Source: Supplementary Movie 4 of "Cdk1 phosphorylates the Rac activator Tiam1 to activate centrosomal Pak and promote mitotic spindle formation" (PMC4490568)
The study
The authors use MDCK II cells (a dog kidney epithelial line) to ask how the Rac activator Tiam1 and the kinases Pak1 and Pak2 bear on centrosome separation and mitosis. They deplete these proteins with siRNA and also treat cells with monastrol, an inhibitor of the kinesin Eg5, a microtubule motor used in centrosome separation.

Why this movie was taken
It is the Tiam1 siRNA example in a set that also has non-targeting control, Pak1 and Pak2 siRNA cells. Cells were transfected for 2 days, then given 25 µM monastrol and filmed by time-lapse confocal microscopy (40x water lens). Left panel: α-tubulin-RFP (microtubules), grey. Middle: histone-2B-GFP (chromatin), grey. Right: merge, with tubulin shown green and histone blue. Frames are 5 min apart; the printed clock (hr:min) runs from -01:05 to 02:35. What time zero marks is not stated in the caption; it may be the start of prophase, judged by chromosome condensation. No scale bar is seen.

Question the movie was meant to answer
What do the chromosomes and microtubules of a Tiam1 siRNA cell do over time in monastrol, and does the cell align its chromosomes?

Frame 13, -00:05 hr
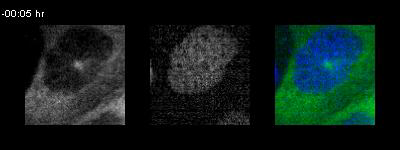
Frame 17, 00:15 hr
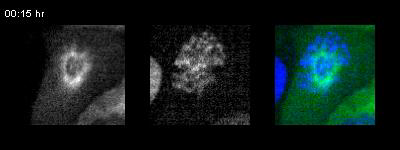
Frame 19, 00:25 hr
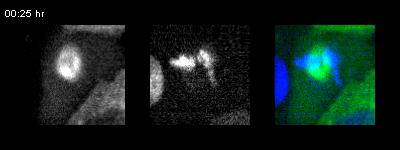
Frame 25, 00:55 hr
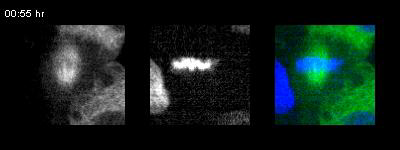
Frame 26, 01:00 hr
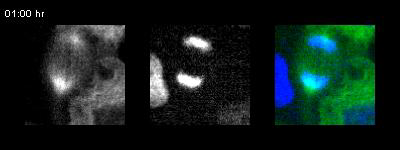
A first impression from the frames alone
Hollow tubulin ring whose cavity shrinks and sits off-centre, possibly with chromatin inside it. Seen: tubulin forms a broad hollow ring at 00:15. By 00:20 it is much brighter, with a small off-centre cavity, and the merge suggests H2B signal inside it while most chromosomes lie outside. By 00:25 the cavity is largely filled. Established: early prometaphase chromosomes can form a rosette around bowed microtubules. Inference: the cavity might contain enclosed chromosomes, unbroken envelope or membrane remnants, or simply space between bowed bundles. Microtubules growing around a still-excluding nuclear remnant, then invading it, would give this shrinking hole and would be a distinct assembly route under weak Eg5.

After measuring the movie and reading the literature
Hollow ring is probably an ordinary forming spindle
Just after the nuclear envelope breaks down, the microtubules of this one cell look like a hollow ring in the image, most simply because a two-poled spindle is assembling around chromosomes that already lay between its poles, and the authors printed what appears to be the same frame.

The decisive tests, a z-stack and membrane and pole markers, cannot be run here, and one that I could run went against my first argument. What follows rests on one cell and two frames.

The ring is real. Five minutes after two tubulin foci stood 36 px apart, tubulin made a closed, unsaturated oval 39 px long. At 00:20 it was shorter and brighter, with a small off-centre hole; its rim is partly clipped by the display.

At 00:15 chromatin lies in the hole: H2B is 129 there, 86 on the rim and 58 outside, and few rotated or shifted controls give so strong an opposition of the two signals (3% and 1%). At 00:20 this is not shown: the correlation is nil, and a bright chromosome mass beside the hole could supply its signal.

The first reader suggested that microtubules enclosed a nuclear remnant that kept tubulin out. I first took the tubulin level in the cavity as evidence against it. That fails: an empty cavity blurred by its bright rim gives the same level. What remains against it is that the dark nuclear shadow has gone over the wider chromatin area, where tubulin rises from about 0.3 to 0.85 of cytoplasm, mainly because the cytoplasm dims. A remnant limited to the small hole is not ruled out, but nothing points to it.

The simpler reading is a young bipolar spindle around chromosomes caught between its poles. In its favour are the two earlier foci, chromatin in the hole at 00:15, and the Pak1 siRNA cell, which shows a chromatin-rich dark centre between two visible poles at frame 14. The Pak2 cell has the dip without a closed ring. Against it, the oval is turned 25 degrees from the earlier pole line, poles are not resolved within the ring, and the next Pak1 frames do not keep a chromatin-filled dip. The compact 00:20 form appeared in none of three other movies. Tilt, shortening or an end-on view may explain it, but none is tested. The control cell is monopolar and its centre is clipped. No effect of Tiam1 can be inferred from one cell per condition.

The authors appear to have printed this ring in Supplementary Fig. 7e without comment. In HeLa cells, chromosomes between opposite centrosomes are known to enter the nascent spindle directly while others gather on its surface (PMC5832872). What is left as new is a clear example in one MDCK cell under these conditions. Interest is low.

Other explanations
1. Still-excluding nuclear remnant later invaded: about 8%. Not decisively excluded. For it: a model with an empty cavity plus blur from the rim reproduces the cavity tubulin, 79 observed and 79 predicted at frame 17 with sigma 3 px (its best fit), 143 observed and 138-140 at frame 18 with sigma 2-3 px; the model is flexible, but the cavity level therefore cannot prove tubulin entry. Against it: the nuclear shadow is lost over the wider chromatin area, whose tubulin/cytoplasm ratio goes from 0.28-0.32 (27/95, 31/98) to about 0.85 (40/47). That change comes mainly from the cytoplasm falling (98 to 47), while the chromatin area rose only from 31 to 40. A remnant confined to the small cavity is thus not ruled out, but has no positive evidence.
2. Tubulin-permeable membrane or lamina remnant in the hole: about 4%; no marker.
3. Empty core of a spindle seen end-on or obliquely, chromosomes outside it: a rosette view. About 8% as the whole account; quite possible for frame 18, where chromosomes lie round the ring and the hole's H2B is not distinctive. Poor for frame 17 (chromatin inside).
4. Saturation or display artefact: about 1%; frame 17 is unsaturated and clear.
5. Monopole seen obliquely: about 1%; two foci before, bipolar anaphase after; the control monopole has a bright centre.

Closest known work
PMC5832872 (opened), nearest. HeLa, tubulin, CENP-A and H2B, 1 min intervals: with centrosomes at opposite sides of the nucleus at breakdown, chromosomes between them go directly to the equator of the nascent spindle and those outside assemble on its surface; 86 and 104 of 190 cells fell into the two classes. Same: separated foci, chromosomes inside and around the young spindle, later plate. Differs: HeLa, no Tiam1 siRNA and no weak Eg5 inhibition in that assay. Left as new: only that one MDCK II cell under these conditions shows a clear tubulin-poor hole, measured here.
PMC5372006 (opened): review; chromosomes between the poles at breakdown congress directly, others peripherally. No ring.
PMC6634967 (opened): actomyosin on envelope remnants surrounds and gathers chromosomes; its remnant lies outside the chromosomes, not in a hole within the spindle.
Titles and abstracts only: PMC13258745, PMC7262599.

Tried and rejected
My first claim that cavity tubulin of 1.74x and 3.6x cytoplasm showed loss of exclusion was withdrawn: blur from the rim can give those values. My first statement that oval and pole line agree to 15-20 degrees was wrong; it is 25 degrees. Persistence of the dip at 00:30 and 00:45 was weakened by nulls. The automatic hole search settled on background in many later frames, and those rows were discarded; its positive case is Pak1 frame 14. A check's automatic centre failed at frames 15-16. Panel misregistration was tested and rejected. In the control, core r is also negative (-0.28 to -0.47) but not distinct under rotation (0.24-0.67), though sometimes under shift (0.00-0.13); its core is 42-129 px and clipped. Mean field tubulin was steady, 45-58 in frames 14-24 except 41 at frame 23; a small focus shift is not excluded.

